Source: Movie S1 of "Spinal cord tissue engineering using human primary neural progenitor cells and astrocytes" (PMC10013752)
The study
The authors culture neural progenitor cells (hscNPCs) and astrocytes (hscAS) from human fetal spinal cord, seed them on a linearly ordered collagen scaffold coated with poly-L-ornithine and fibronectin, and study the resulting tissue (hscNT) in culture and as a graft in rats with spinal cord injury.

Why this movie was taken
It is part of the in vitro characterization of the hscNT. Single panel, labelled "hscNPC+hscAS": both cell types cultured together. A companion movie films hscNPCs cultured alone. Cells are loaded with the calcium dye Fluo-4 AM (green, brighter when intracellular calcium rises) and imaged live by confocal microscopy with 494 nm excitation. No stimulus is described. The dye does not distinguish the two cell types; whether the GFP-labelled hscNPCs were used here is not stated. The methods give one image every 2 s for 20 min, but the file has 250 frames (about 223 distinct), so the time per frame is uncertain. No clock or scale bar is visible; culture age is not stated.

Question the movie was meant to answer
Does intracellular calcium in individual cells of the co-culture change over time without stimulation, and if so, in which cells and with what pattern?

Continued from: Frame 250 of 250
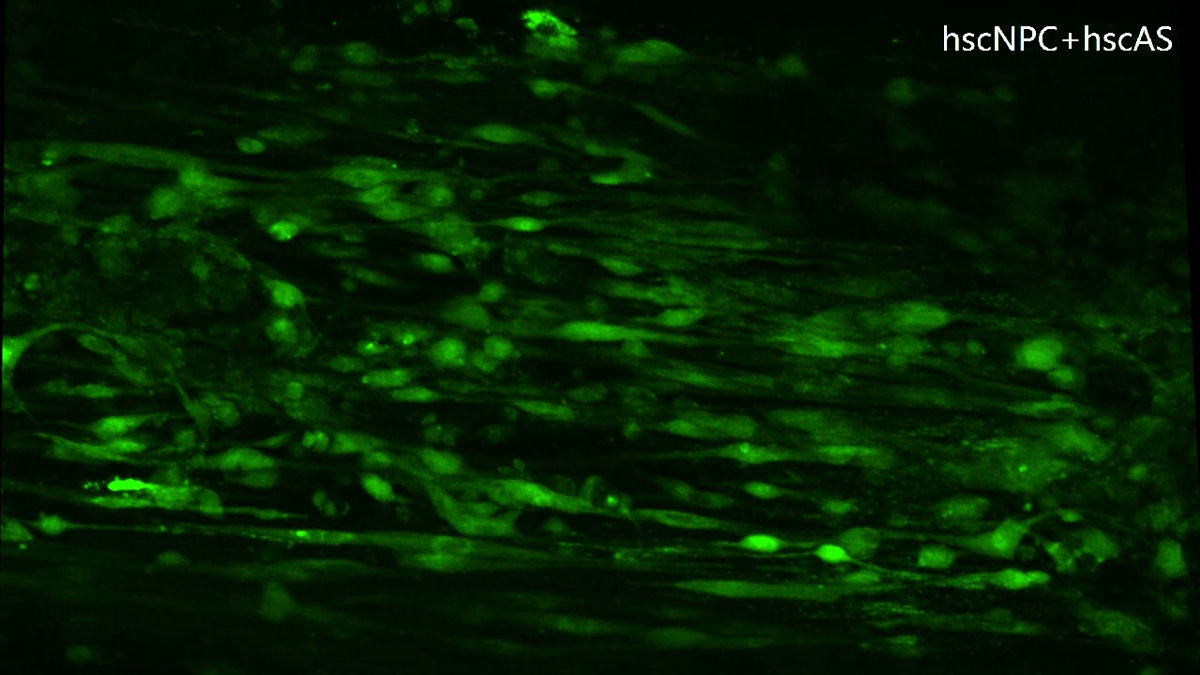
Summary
Cells keep cytosolic calcium low by balancing channel entry and ER release against ER and plasma-membrane pumps, and Fluo-4 reports shifts in that balance. In this co-culture, aligned along what is probably the ordered collagen, most cells show no transient. They fade gradually, by about a quarter over the movie, probably through bleaching or dye leakage, so their lasting brightness differences probably reflect dye load, thickness, GFP or a stable set point.

A scattered minority fires. Two small somata flash briefly at frames 18 and 27. A crescent-shaped cell doubles its signal at frames 53 to 54, peaks again near 58 and is almost back by 65. A bright spindle cell and its process fire from frame 59. From frame 91 a slender bipolar cell brightens in its soma and both processes, peaks near 97 to 102, keeps about a third of its excess at 129, and then settles on a raised plateau. A small two-lobed cell fires repeatedly, near frames 107 to 118, 136, 163, 193, 201 and 234, with a weaker event near 211. A dim rounded cell fires near 157 and again, more weakly, near 209, and a thin spindle at 226 and 241. No wave or synchrony appears. The crescent cell later changes shape and loses signal. Clock time per frame is uncertain.

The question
The movie answers this largely: calcium changes without a stimulus in some single cells. The slender bipolar cell is the clearest case, at baseline through frame 90, bright from 93, and still raised at 250. The flash at frame 27, the crescent event and the process at frame 59 are also clear. Patterns differ: brief spikes, a slow peak with plateau, and irregular repetition in one cell. Activity is sparse and uncoordinated.

The movie cannot say which cell type is active, because the dye labels both and shape is ambiguous. Uncertain timing prevents true rates, and small or very brief events could be missed. The authors caption the progenitor-only movie as showing no spontaneous surges. Most of its cells do stay steady, although a few rounded ones brighten or change shape. However, its picture refreshes only about twenty times, so flashes as brief as those here could go unseen. An effect of astrocytes is suggested, not shown.

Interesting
First, the bipolar cell settles at a raised level after its peak. Store-operated entry following ER release could sustain this, as could prolonged depolarization; a focus shift is possible. I am fairly sure of the persistent brightness, less of its cause. Ratiometric imaging with store-operated or voltage-gated channel blockers would test it.

Second, the two-lobed cell repeats while the soma touching it stays level, and neighbours of the other active cells do not follow either. Gap-junction coupling or ATP signalling may be weak here, or single events too small to spread. Confidence is moderate. Dye transfer between cells, or uncaging IP3 in one cell, would test coupling. The dye itself is also a concern: in rat suprachiasmatic slices, loading Fluo-4 induced calcium spikes in otherwise silent cells (PMC2835761). A genetically encoded sensor would check this.

Third, the crescent cell fires, then over the next two hundred frames its crescent fades and the point inside it brightens by frame 250, while elongated neighbours stay aligned. It could be a stressed or dying cell, or one that has engulfed debris. The reshaping is clear, its meaning uncertain. Annexin V, a membrane-impermeant dye, a lysosomal marker and a lineage label would separate these.

